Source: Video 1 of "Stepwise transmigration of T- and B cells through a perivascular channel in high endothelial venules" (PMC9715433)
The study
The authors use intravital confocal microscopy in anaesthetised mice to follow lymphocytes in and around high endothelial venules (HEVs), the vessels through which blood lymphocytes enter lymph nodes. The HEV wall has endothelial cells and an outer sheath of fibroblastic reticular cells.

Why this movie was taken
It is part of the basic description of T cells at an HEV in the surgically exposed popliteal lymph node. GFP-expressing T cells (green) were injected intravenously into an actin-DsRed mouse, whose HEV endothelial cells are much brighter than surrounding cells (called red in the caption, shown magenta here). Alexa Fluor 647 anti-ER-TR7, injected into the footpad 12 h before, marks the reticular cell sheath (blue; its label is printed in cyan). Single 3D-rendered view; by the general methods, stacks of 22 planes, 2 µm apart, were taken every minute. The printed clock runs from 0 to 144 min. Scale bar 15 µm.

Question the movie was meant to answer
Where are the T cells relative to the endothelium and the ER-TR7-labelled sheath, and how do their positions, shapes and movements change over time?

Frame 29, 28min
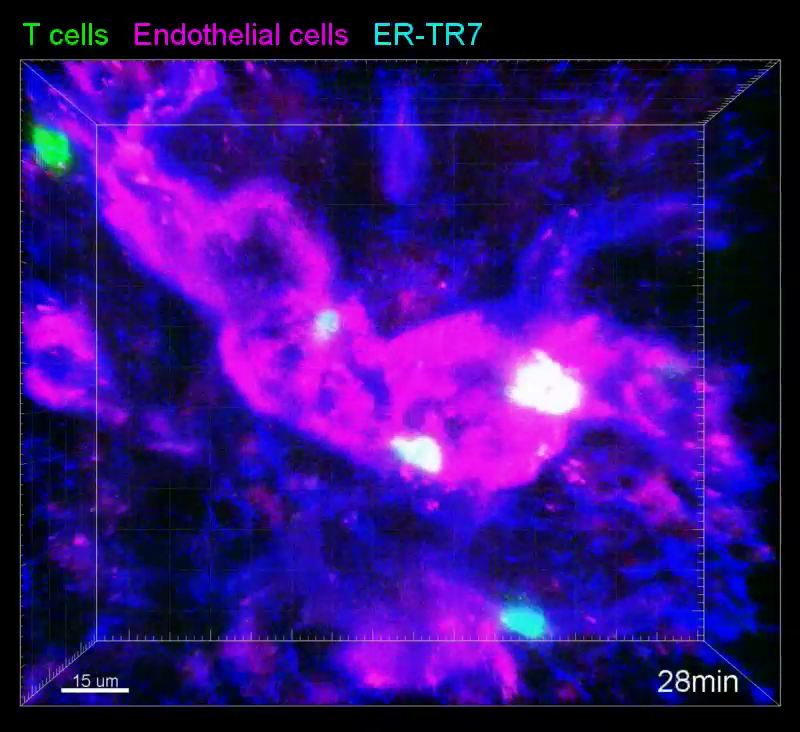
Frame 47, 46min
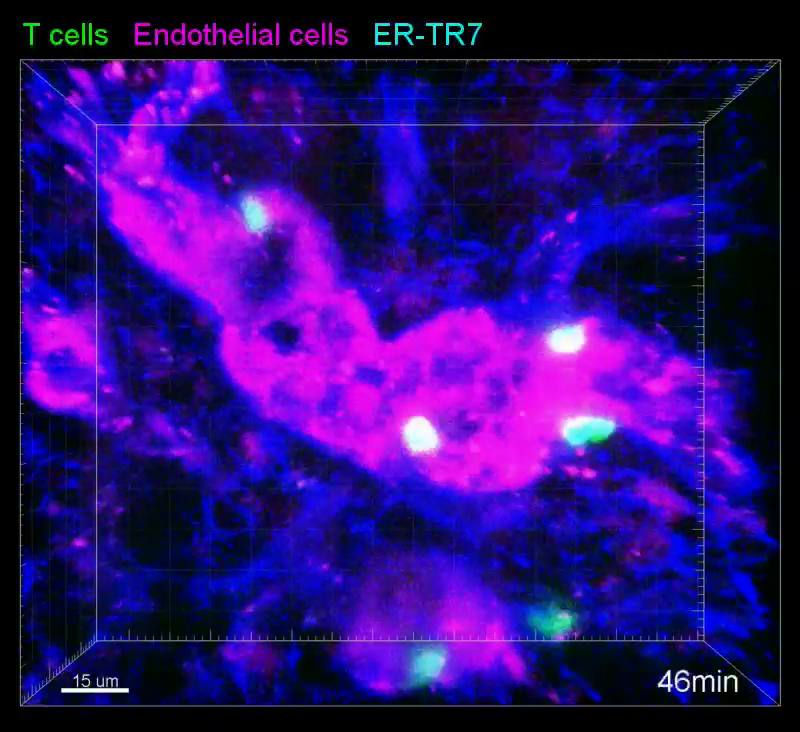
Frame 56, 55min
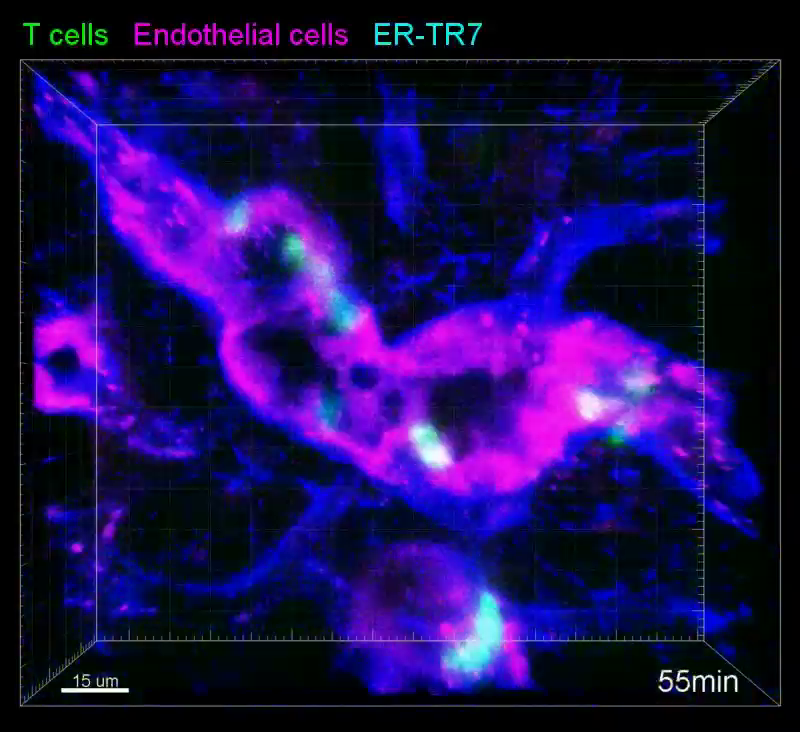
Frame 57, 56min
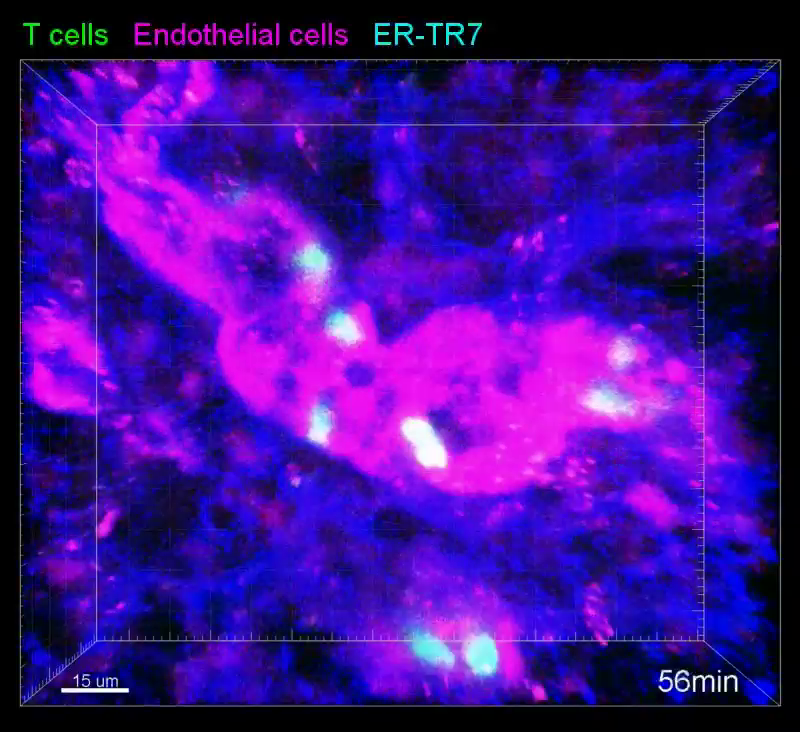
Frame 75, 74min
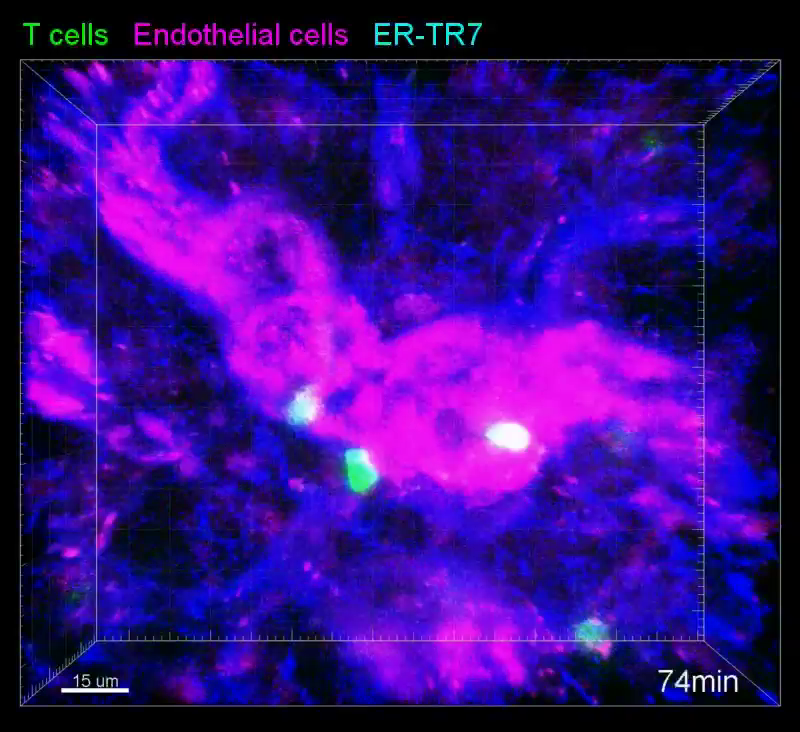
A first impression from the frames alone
T cells repeatedly leave the HEV at a few discrete places. Frames and notes: apparent exits recur at the waist's lower wall (56-57, 74-75, 104-106, 139-140 min), the second lower-wall point (20-22, 67-70, 132-133), the tapering-end border (47-50, 84-86, 100-102) and the cleft (63-64, 92-97). Different cells use these places over more than an hour, while long stretches of wall show little exit. Inference: lasting local permissiveness, such as sheath gaps, thin basement membrane, loose endothelial junctions or local chemokine. The sites recur more convincingly than any cause is shown. Sampling is small and a single projection favours exits seen edge-on.

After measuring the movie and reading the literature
T cells leave the venule at repeated spots
In this one vessel 14 of 16 located T cell exits fall at five repeated places over about two hours, which is what the source paper itself reports and maps as "hot spots" on the same vessel.

Lymphocytes entering a lymph node cross the endothelium of a high endothelial venule, crawl in the channel beneath, then cross a sheath of reticular cells. The reader saw different T cells leaving this vessel at the same few places.

What failed or could not be run comes first. Exits are not shown to cluster beyond where cells dwell (occupancy-weighted p=0.07-0.41), no unselected control movie exists, and no cause can be tested here.

What is seen: in one vessel, 14 of 16 located silhouette exits fall at five repeated sites, 11 of them at the reader's four. Three cells leave at the waist (57, 106, 139-140 min) within 3.4 µm, with a fourth exit 12 µm upstream. Three leave at a second lower-wall point, one uncertain, three at the tapering-end border, two in the cleft, and three at the top, which the reader missed. Drift reaches 2.4 µm horizontally, so the tightest spreads are not exact.

Against a uniform wall the grouping is clear: nearest neighbour 5.5 versus 12.1 µm, p=0.003, and p=0.009 without the two uncertain exits. Against an occupancy-weighted wall it is not: p=0.068 and 0.103. Two cruder lists gave no nearest-neighbour clustering, though planted clusters were found. Exits were picked partly by guided eye, which favours clustering; waiting at an exit raises occupancy, which works against it.

The source paper already reports this on this vessel. Its abstract announces hot spots. Figure 3B shows the three waist exits with matching times, and Video 4 shows the same cells in orthogonal sections. Figure 3E marks hot spots at all five places in 3D; fitting them to my coordinates leaves 1.6-3.7 µm. Other vessels show hot spots for B cells and endogenous cells, but these were chosen by the authors. T and B cells share sheath hot spots beyond prediction in seven mice. The idea of discrete exit sites is credited to an earlier "exit ramps" paper, which I did not open.

On cause, the authors find sheath-crossing sites enriched under CD11c+ dendritic cells (78% of T-cell hot spots against 55% coverage), but say this may not be causal. Gaps, basement membrane, junctions and chemokine are untested.

Methods call a site used by two or more cells a hot spot, and I found no single-type test against random or dwell-weighted positions. That caveat is all that remains. The observation is real and published; interest is low.

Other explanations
1. Cells leave where they accumulate or crawl most. For: occupancy-weighted p=0.07-0.41; large occupancy patches at the lower wall and beside the tapering end. Against: circular, since waiting raises occupancy, and only 16 exits. About 35-45% as a substantial contributor; can coexist with hot spots.
2. Edge-on projection bias. For: one projection. Against: the authors' 3D map gives the same sites. It can hide exits facing the viewer, so 14 of 16 describes silhouette exits only. About 10% as main cause of the grouping.
3. Chance among few, partly guided picks. Against: uniform p=0.003-0.04. For: selection inflates significance; two unrefined lists gave no nearest-neighbour clustering. About 10%.
4. Drift, flicker or splicing. Shifts at most 2.4 µm. Under 3% as the cause, though it limits precision.
5. Sheath gaps, thin basement membrane, loose junctions, local chemokine or dendritic cells as cause: untested in this movie, none measured.

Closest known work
Nearest: PMC9715433, the source (opened): same vessel, sites and conclusion; adds 3D separation of endothelial and sheath crossing, B cells and dendritic-cell coverage. It cites an earlier paper (its ref 11) for T cells leaving through discrete "exit ramps", not found in the open collection and not opened. PMC6581778 (opened at keyword passages): lymphocytes cross HEVs mainly by the paracellular route (about 90%) and pause in HEV pockets; no repeated-site map in the passages seen. PMC10378177 (abstract only): macrophage-linked ICAM-1 hot spots for neutrophils in gut. PMC11294460 (abstract only): dendritic cells cross lymphatic endothelium at multicellular junctions. Left as new: nothing positive; only the occupancy caveat in one movie.

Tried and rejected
Raw auto-tracker list (23 crossings): identity swaps, inward moves and overlying cells; no nearest-neighbour clustering (p=0.63 uniform, 0.88 occupancy). First vetted list (11): wrong cleft coordinates; p=0.54 and 0.82, pairs p=0.03 and 0.28; replaced after viewing frames 64 and 93-97. The 15-exit list missed the early top exit, added at a check. The 74-75 min exit was split from the waist site. Apparent exits on the upper limb at 126-139 min and at the far tapering tip (14-16, 125-127 min) were left out as unresolved in projection; including them would lower the 14 of 16 fraction. My first draft faulted the paper's hot-spot count; the Methods definition removes that point. No unselected negative movie was available.

